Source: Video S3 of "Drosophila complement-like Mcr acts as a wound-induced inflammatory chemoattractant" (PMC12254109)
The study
The authors wound the wing epithelium of living Drosophila pupae with a laser, film macrophages (the fly's inflammatory blood cells), and test what Mcr, a complement-like protein also found at epithelial septate junctions, does in the response to injury.

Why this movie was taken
Macrophage nuclei are labelled so that single cells can be tracked. Two pupal wings, 18 h after puparium formation, are shown side by side: control (left) and RNAi knockdown of Mcr (right), driven by engrailed-Gal4 only in the posterior compartment of the epithelium, where the wound is made. The anterior compartment is wild type (wt) in both. Magenta dots are macrophage nuclei; the light magenta area is the posterior compartment. Green shows the epithelial cells, probably E-cadherin-GFP (the caption does not name this marker). The dark hole is the wound. Confocal stacks (25 slices, 2 µm apart) were taken every 30 s; the clock runs from 00:00 to 25:00 (min:s). Scale bar 50 µm.

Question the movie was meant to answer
How do macrophages move after a wound, and does this depend on Mcr in the wounded epithelium?

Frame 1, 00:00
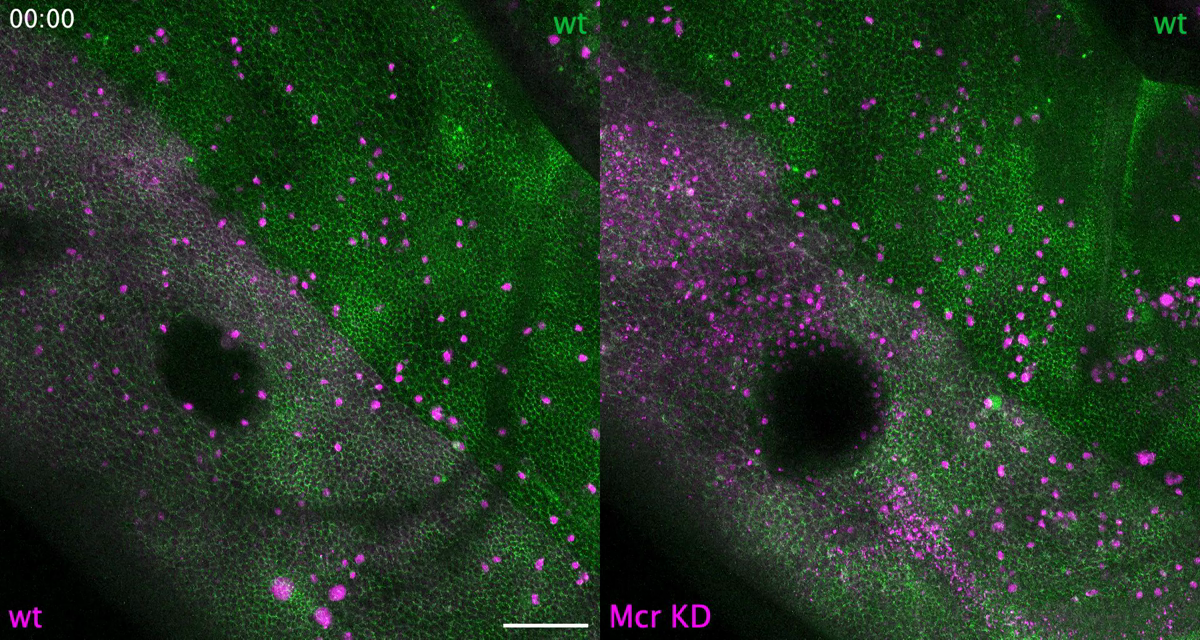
The pupal wing at this stage is two thin epithelial sheets enclosing a fluid-filled space in which macrophages roam. Adherens junctions hold the epithelial cells together, and septate junctions, which include Mcr, seal the gaps between them. In other work, hydrogen peroxide made at the damage primes macrophages to respond (PMC7902905), while the attractant that guides them is inferred to come from the cells of the wound margin and to spread too slowly to be hydrogen peroxide or ATP (PMC4985561). The experiment asks whether that recruitment needs Mcr in the wounded epithelium; because only posterior epithelial cells lose it, the macrophages themselves should be genetically normal for Mcr.

At clock zero both epithelia are already breached: the junctional network stops at the wound edge and is intact beyond it. In the control, macrophages are still dispersed through both compartments, with only a handful at or within the wound, so recruitment has barely begun. The knockdown wound is larger, about one and a half times the control's area, so the injuries are not well matched. Its posterior epithelium still forms a continuous sheet, but contains dense small labelled spots, some beside the wound. Many look smaller than macrophage nuclei and may be epithelial nuclei or dying-cell fragments, so their closeness is not evidence of recruitment. The larger, separate nuclei, including many in the wild-type anterior, are the safer cells to follow.

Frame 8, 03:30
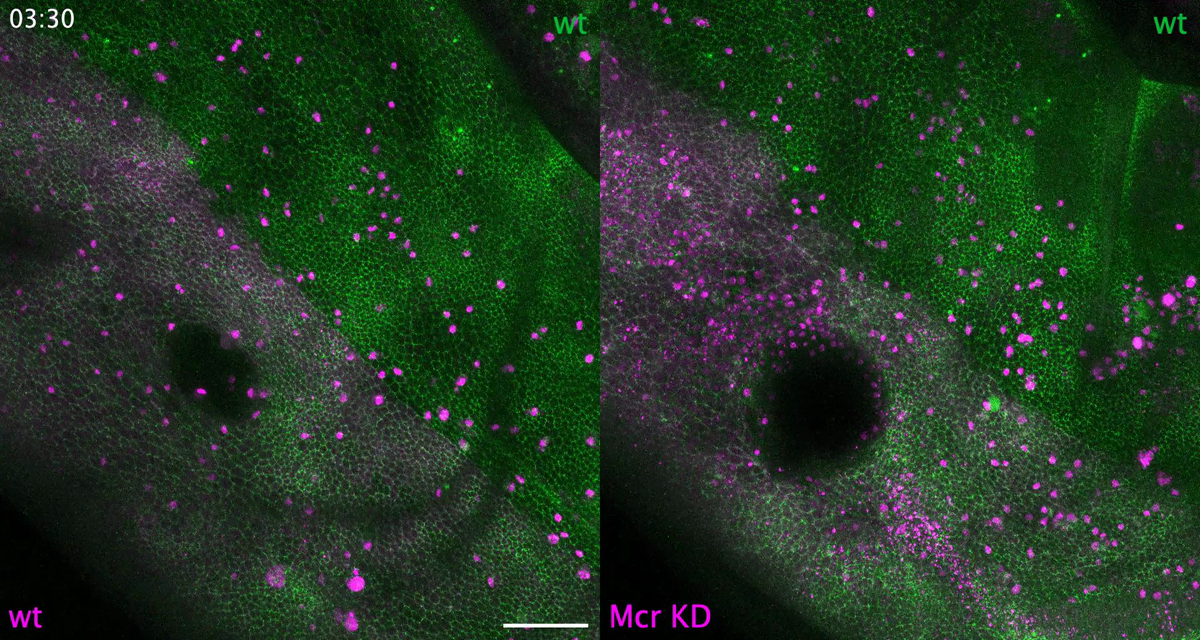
In the control wing, the macrophages around the wound turn toward it together. Within about 90 µm of its centre most nuclei that move do so inward: those 35–60 µm away lead, at about 1.6 µm/min on average, and those at 60–90 µm follow more slowly. One nucleus at the rim travels about 14 µm into the gap and others just outside climb to the edge. Farther off, including in the anterior compartment, macrophages keep wandering with no common heading. A response graded by distance fits an attractant still concentrated near the damage and spreading outward, or distant cells that have not yet polarised; the cues themselves are not visible here. The control wound has also lost about a fifth of its area, probably because the surrounding epithelium is beginning to contract or spread inward.

In the Mcr-knockdown wing, the wound has barely changed and no clear wave of macrophages converges on it. The small spots beside it largely hold their positions, strengthening the suspicion that many belong to the epithelium or to debris. With only a few minutes elapsed and the knockdown wound larger, it is too early to attribute the difference to Mcr.

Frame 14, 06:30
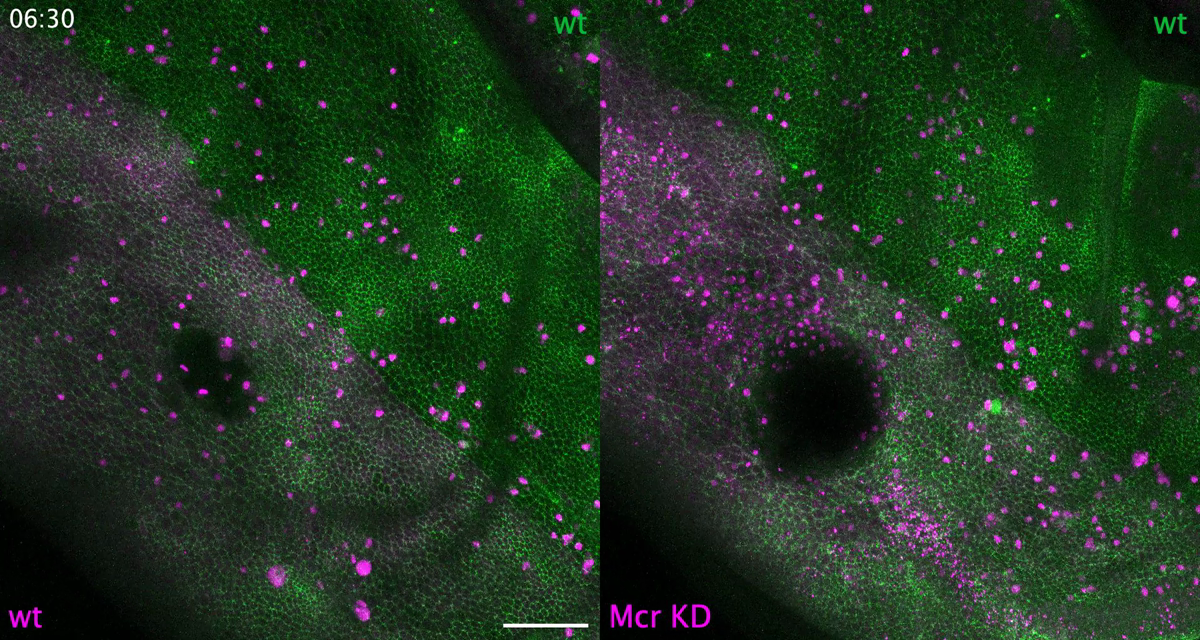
In the control wing, macrophages that reach the damage are staying there while their neighbours keep closing in. One nucleus remains almost stationary inside the gap throughout, another moves inward from the rim on the side nearer the anterior compartment, and a third crosses about 10 µm from the opposite rim into the gap. Between 35 and 90 µm from the wound centre, inward-moving nuclei still clearly outnumber those moving away. Such stop-and-stay behaviour is what cells engulfing debris would show, though nuclei alone cannot reveal phagocytosis. Anterior macrophages still shift only locally without a shared heading, so the guided population is a posterior neighbourhood of the wound; the attractant has probably not reached distant cells strongly, or they have yet to respond. The epithelial gap keeps shrinking, by a further sixth or so of its area.

In the knockdown wing, the wound keeps its size and no macrophage is seen crossing into its centre. A few nuclei sit at its rim, but most small spots nearby hold position. The contrast is beginning to favour weaker recruitment without epithelial Mcr, but the larger wound remains a confounder.

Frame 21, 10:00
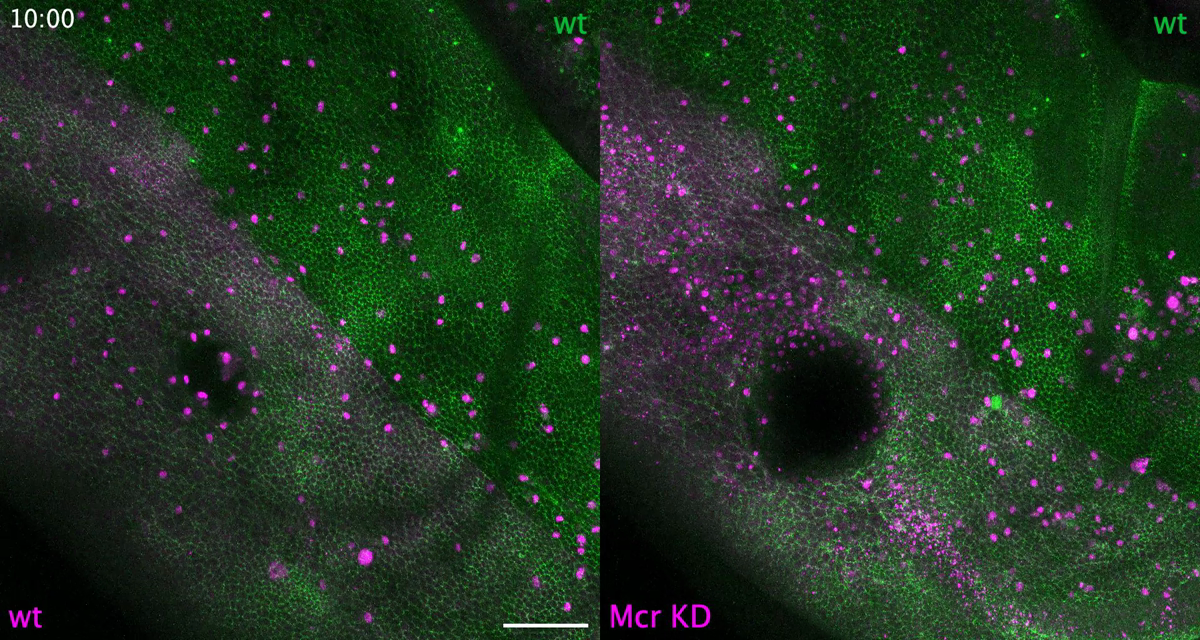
In the control wing, recruitment continues as a local accumulation while the wound edge closes in beneath it. Two or three posterior macrophages on one side of the wound move to its rim, and those already inside shuffle only slightly, so cells are arriving faster than they leave. About ten nuclei now lie in or right around the gap. This retention suggests that macrophages near the damage switch from searching to clearing it, although the nuclear label cannot show engulfment. The inward heading now holds only within about 60 µm of the wound centre; between 60 and 90 µm as many nuclei move away as approach, so the effective attractant range looks short. The epithelial gap loses about another quarter of its area, a clear step of closure.

In the knockdown wing, the wound stays open at about the same size and its centre remains empty. Most nuclei along its rim scarcely move, but one larger nucleus crawls roughly 10 µm toward the gap from the edge of a dense patch of small spots, so approach is rare and not abolished. Anterior macrophages, which are wild type, still change position without converging, so they are motile; a missing or unread directional cue would fit better than immobility. Wound size and depth remain alternative explanations.

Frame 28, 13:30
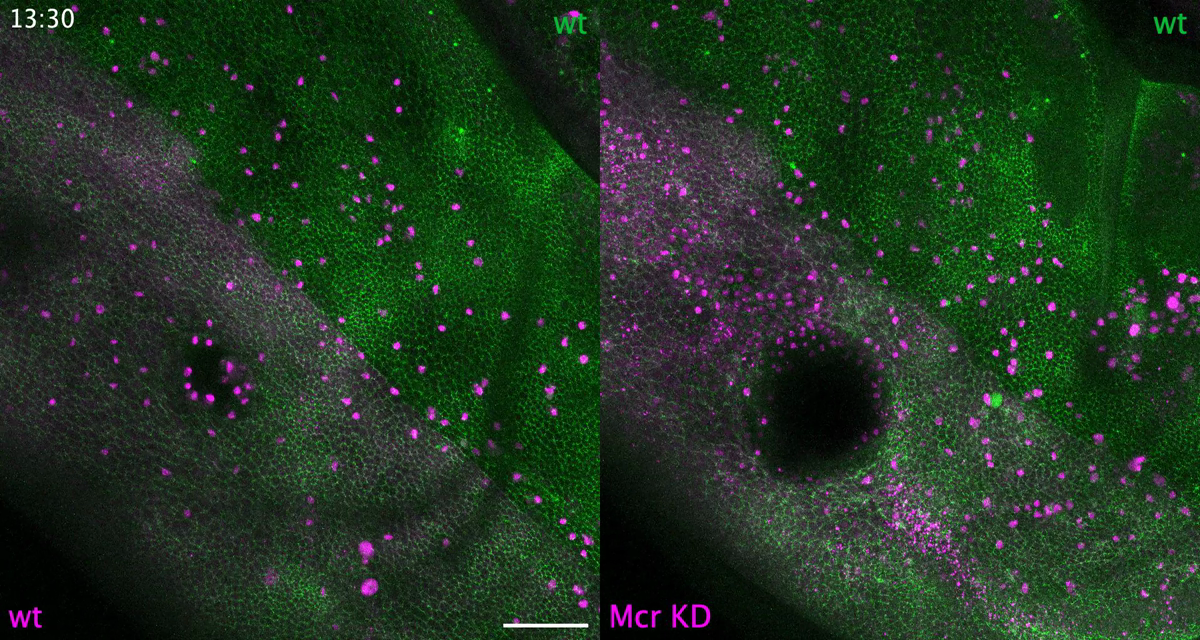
Control macrophages at the damage are now held there rather than passing through. About a dozen nuclei lie in or around the gap, only slightly more than before. They are drawn closer together: one on the side away from the anterior compartment moves several micrometres inward, while several on the opposite side bunch along the margin. Slight inward epithelial movement may carry some of them. The inner nucleus stays beside diffuse labelled material, which could be debris or another out-of-focus macrophage, so engulfment remains a guess.

Near the compartment boundary, one posterior macrophage drifts away from the wound and a neighbouring pair barely moves, so the earlier approach there has not become sustained recruitment. The attractive signal still appears to act locally.

In the Mcr-knockdown wing, the gap stays about the same size with an empty centre, and the rim nuclei hold position. Wild-type anterior macrophages shift without converging, still consistent with a weak wound cue, although the larger injury prevents assigning this to Mcr alone.

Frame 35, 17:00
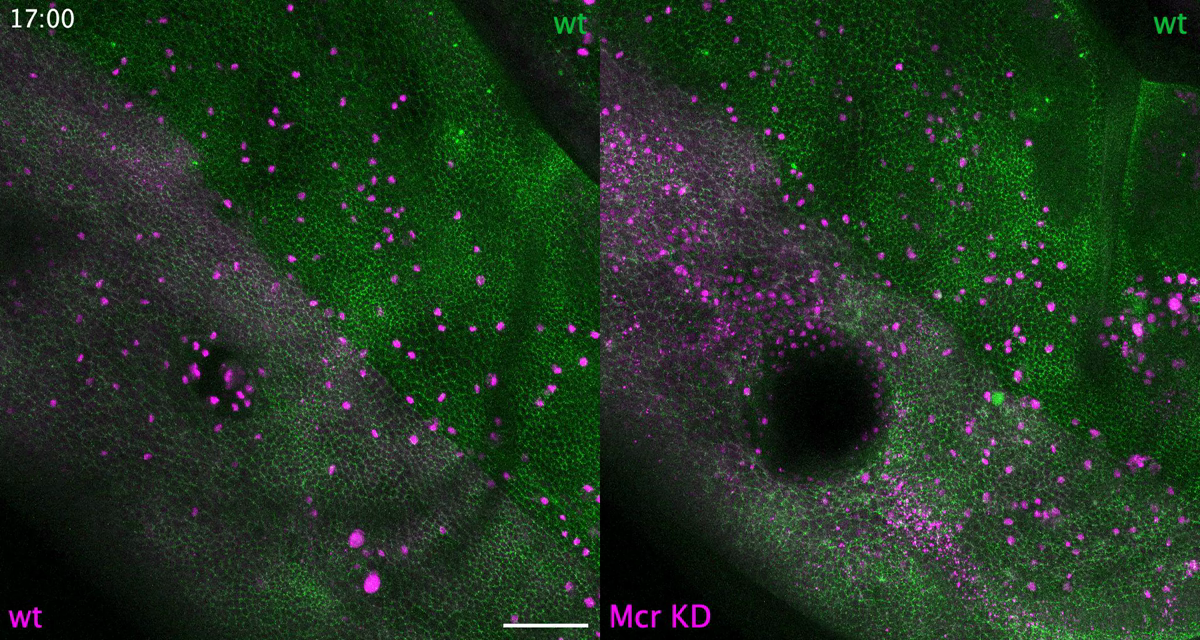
The control macrophages at the wound are now mainly rearranging within a retained group, with only one or two late arrivals. Around fourteen nuclei lie in or around the gap. One leaves the rim on the side away from the compartment boundary and travels a few micrometres to join its neighbours, others bunch at one end of the gap, and a dim nucleus comes in about 10 µm from the surrounding posterior tissue. Such short moves without departure fit cells probing debris or still held by a local cue. The nucleus beside diffuse labelled material stays put, but engulfment is still unproven. With little net closure of the gap, most of this reshuffling is probably active crawling, not passive carriage by the epithelium.

Farther out, macrophages near the compartment boundary and in the anterior wander without converging, and few are left in the posterior tissue just outside the group, so the pool within effective range may be nearly used up.

In the Mcr-knockdown wing the gap stays open and empty, with rim nuclei almost fixed. Another few minutes without entry makes mere delay less likely, but wound size still confounds the comparison.

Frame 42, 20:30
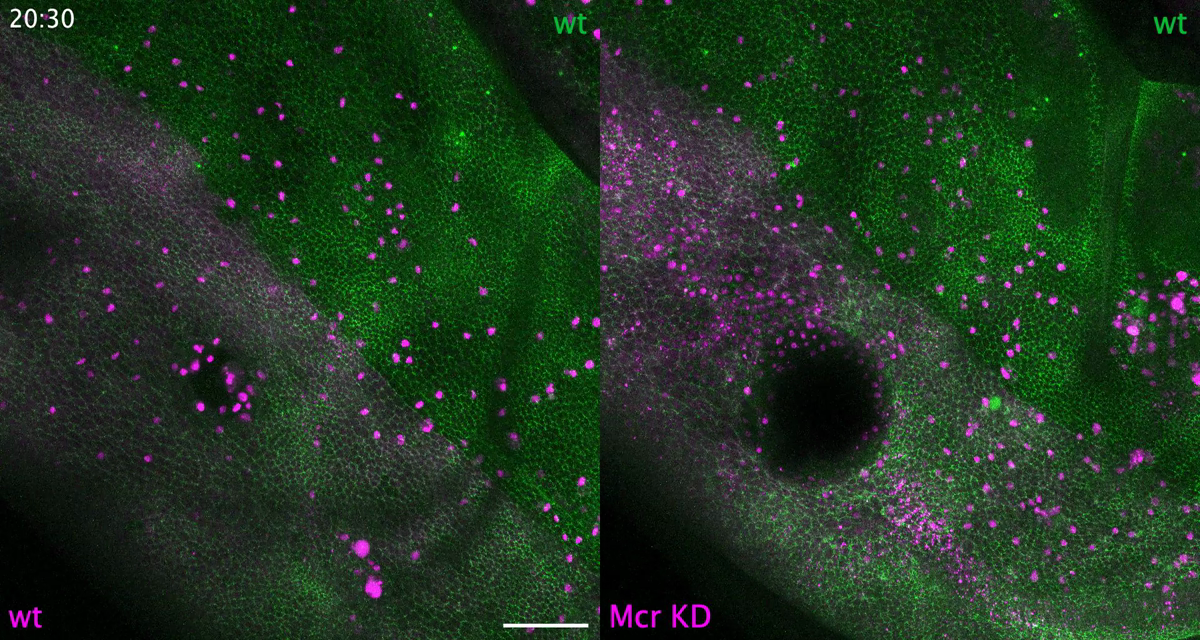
The control macrophages at the wound are still a retained group that works its way around the margin, with one or two additions from the nearby posterior tissue. About sixteen nuclei now lie in or beside the gap. Two slide several micrometres along the rim farthest from the compartment boundary, others pack more tightly at one end, and none clearly leaves. The gap barely narrows, so the cells are probably crawling over debris or the cut edge under a local cue.

In the control anterior, one macrophage crawls about 23 µm toward the boundary, roughly in the wound's direction, and ends beside a pair of others; a companion that set out with it turns back. Because nearby cells do not follow, this could be ordinary patrolling or contact between macrophages as easily as a weak long-range response.

In the knockdown wing, the centre remains empty and most rim nuclei keep their places. One larger nucleus crawls about 9 µm up to the rim, near another already there, but neither enters, while anterior macrophages still move without converging. This again argues against general immobility, but does not separate loss of epithelial Mcr from the larger wound.

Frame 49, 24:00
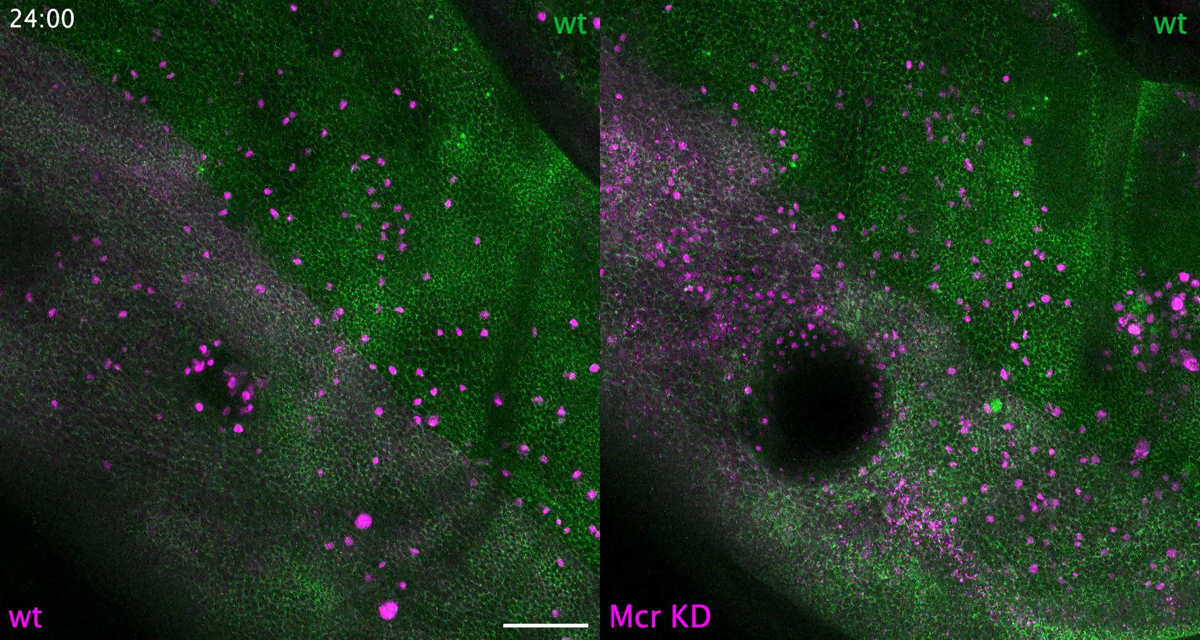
The control wound still holds most of its macrophages, which tighten into two groups on opposite sides of the gap, with about fifteen nuclei in or beside it. One bright nucleus breaks the pattern: it leaves the rim and crawls about 12 µm outward over the epithelium, passing a dimmer neighbour, so retention is strong but not absolute. Whether it has finished clearing, lost the cue or is only circling the wound cannot be told from its nucleus. The gap hardly narrows, so retention, more than new arrival, keeps the numbers up.

Near the compartment boundary, one posterior macrophage crawls about 15 µm without closing on the wound, and others go their own way, supporting a short-range cue. Two much larger labelled bodies deeper in the posterior move apart; they may be macrophage clusters or laden cells, and are not recruitment.

The knockdown wound remains open and empty. Many of its rim nuclei are small, closely spaced and nearly fixed, so they are probably epithelial. Anterior cells still move without converging. This fits a need for epithelial Mcr, but the unequal wounds leave it unproven in this pair.

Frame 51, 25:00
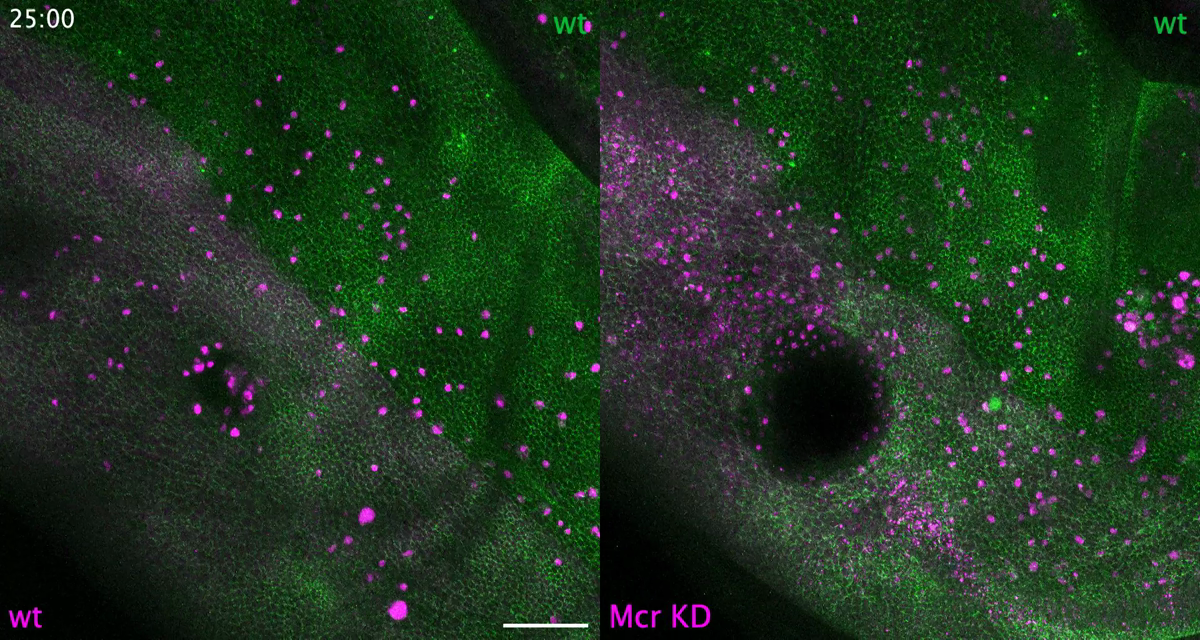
The control macrophages end the recording still held at the damage: about fifteen nuclei remain in or beside the gap, shifting only slightly, with no clear arrival or departure in this last minute. A persistent local cue or contact with debris probably keeps them there, though nuclei alone cannot show engulfment.

Macrophages elsewhere are still motile. In the control anterior, one nucleus crawls about 8 µm toward a neighbouring macrophage, and another slides roughly 6 µm along the compartment boundary; both move away from the wound. These displacements show that distant cells can travel quickly without being steered toward the injury, supporting short-range recruitment.

The Mcr-knockdown wound stays open and empty, with its rim nuclei unchanged. Over 25 minutes, the control gathers and retains nearby macrophages while the knockdown shows no comparable influx. That fits epithelial Mcr promoting attraction or retention, but this pair cannot separate the two or exclude an effect of the larger wound.

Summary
A wounded wing epithelium and the patrolling macrophages beneath it work as a pair: in other work, cells of the wound margin are inferred to release a slowly spreading attractant (PMC4985561), and macrophages come to clear debris. In the control, about half a dozen macrophages lay at the wound at 00:00. Over the first 06:30, nearly nine in ten of those tracked 35–90 µm from its centre moved inward; beyond 90 µm there was no shared heading. About a dozen had gathered by 13:30, about sixteen by 20:30 and about fifteen remained at 25:00, while nearby posterior tissue was left sparser. Retained cells mainly rearranged, and one crawled back out after 22:00. The control gap closed alongside, losing half to two-thirds of its area by 13:30 (roughly 60 to 35–40 µm across) and then stalling. In the Mcr-knockdown wing, the gap of roughly 70 µm widened slightly and its centre stayed empty. Most rim nuclei were fixed and probably epithelial; two or three larger nuclei crept to the rim but none entered.

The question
After wounding, nearby control macrophages move to the gap and stay, while those farther away show no shared heading. With Mcr depleted from the posterior epithelium, no comparable influx occurs, although wild-type anterior macrophages still move. The movie answers the first part clearly for this control wing, and the dependence on Mcr only partly: there is one wing per condition, the knockdown wound is larger, and small labelled spots obscure counts near it. The contrast is clearest at 13:30, 20:30 and 25:00, set against 00:00. Two other movies of the study help. In one, with wounds of nearly equal starting size, control macrophages fill the gap within 20 min and knockdown macrophages do not enter. In the other, knockdown of the septate junction proteins Nrx-IV or Coracle leaves recruitment and closure visible. Together they favour a role for Mcr itself over wound size or general junction loss, in attraction or retention. Tracks from several size-matched wounds are still needed.

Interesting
1. The knockdown wound does not close, whereas the control narrows fastest while macrophages are arriving. Mcr loss might impair the contractile wound edge, or too few macrophages might slow closure. The difference recurs in the near-matched pair; its cause is not shown. Test: myosin imaging, and macrophage ablation in control wings.

2. Wild-type anterior macrophages in the knockdown wing move more slowly than in the control, about 0.7 against 1.2 µm/min net over 6 min. A signal from the neighbouring Mcr-depleted tissue could slow them, but so could differences between animals, and some slow objects may not be macrophages. A group around large labelled bodies there is already present at 00:00 and tightens only a little. Test: unwounded knockdown wings and repeated controls.

3. Dense, nearly fixed small spots fill parts of the knockdown posterior from 00:00. They may be dying-cell fragments, which could distract macrophages, or epithelial nuclei. Similar spots lie beside the Nrx-IV knockdown wound, where macrophages still gather, so spots alone do not block recruitment. Their identity is a guess. Test: pre-wound imaging, cleaved Dcp-1 staining, and blocking apoptosis with p35.

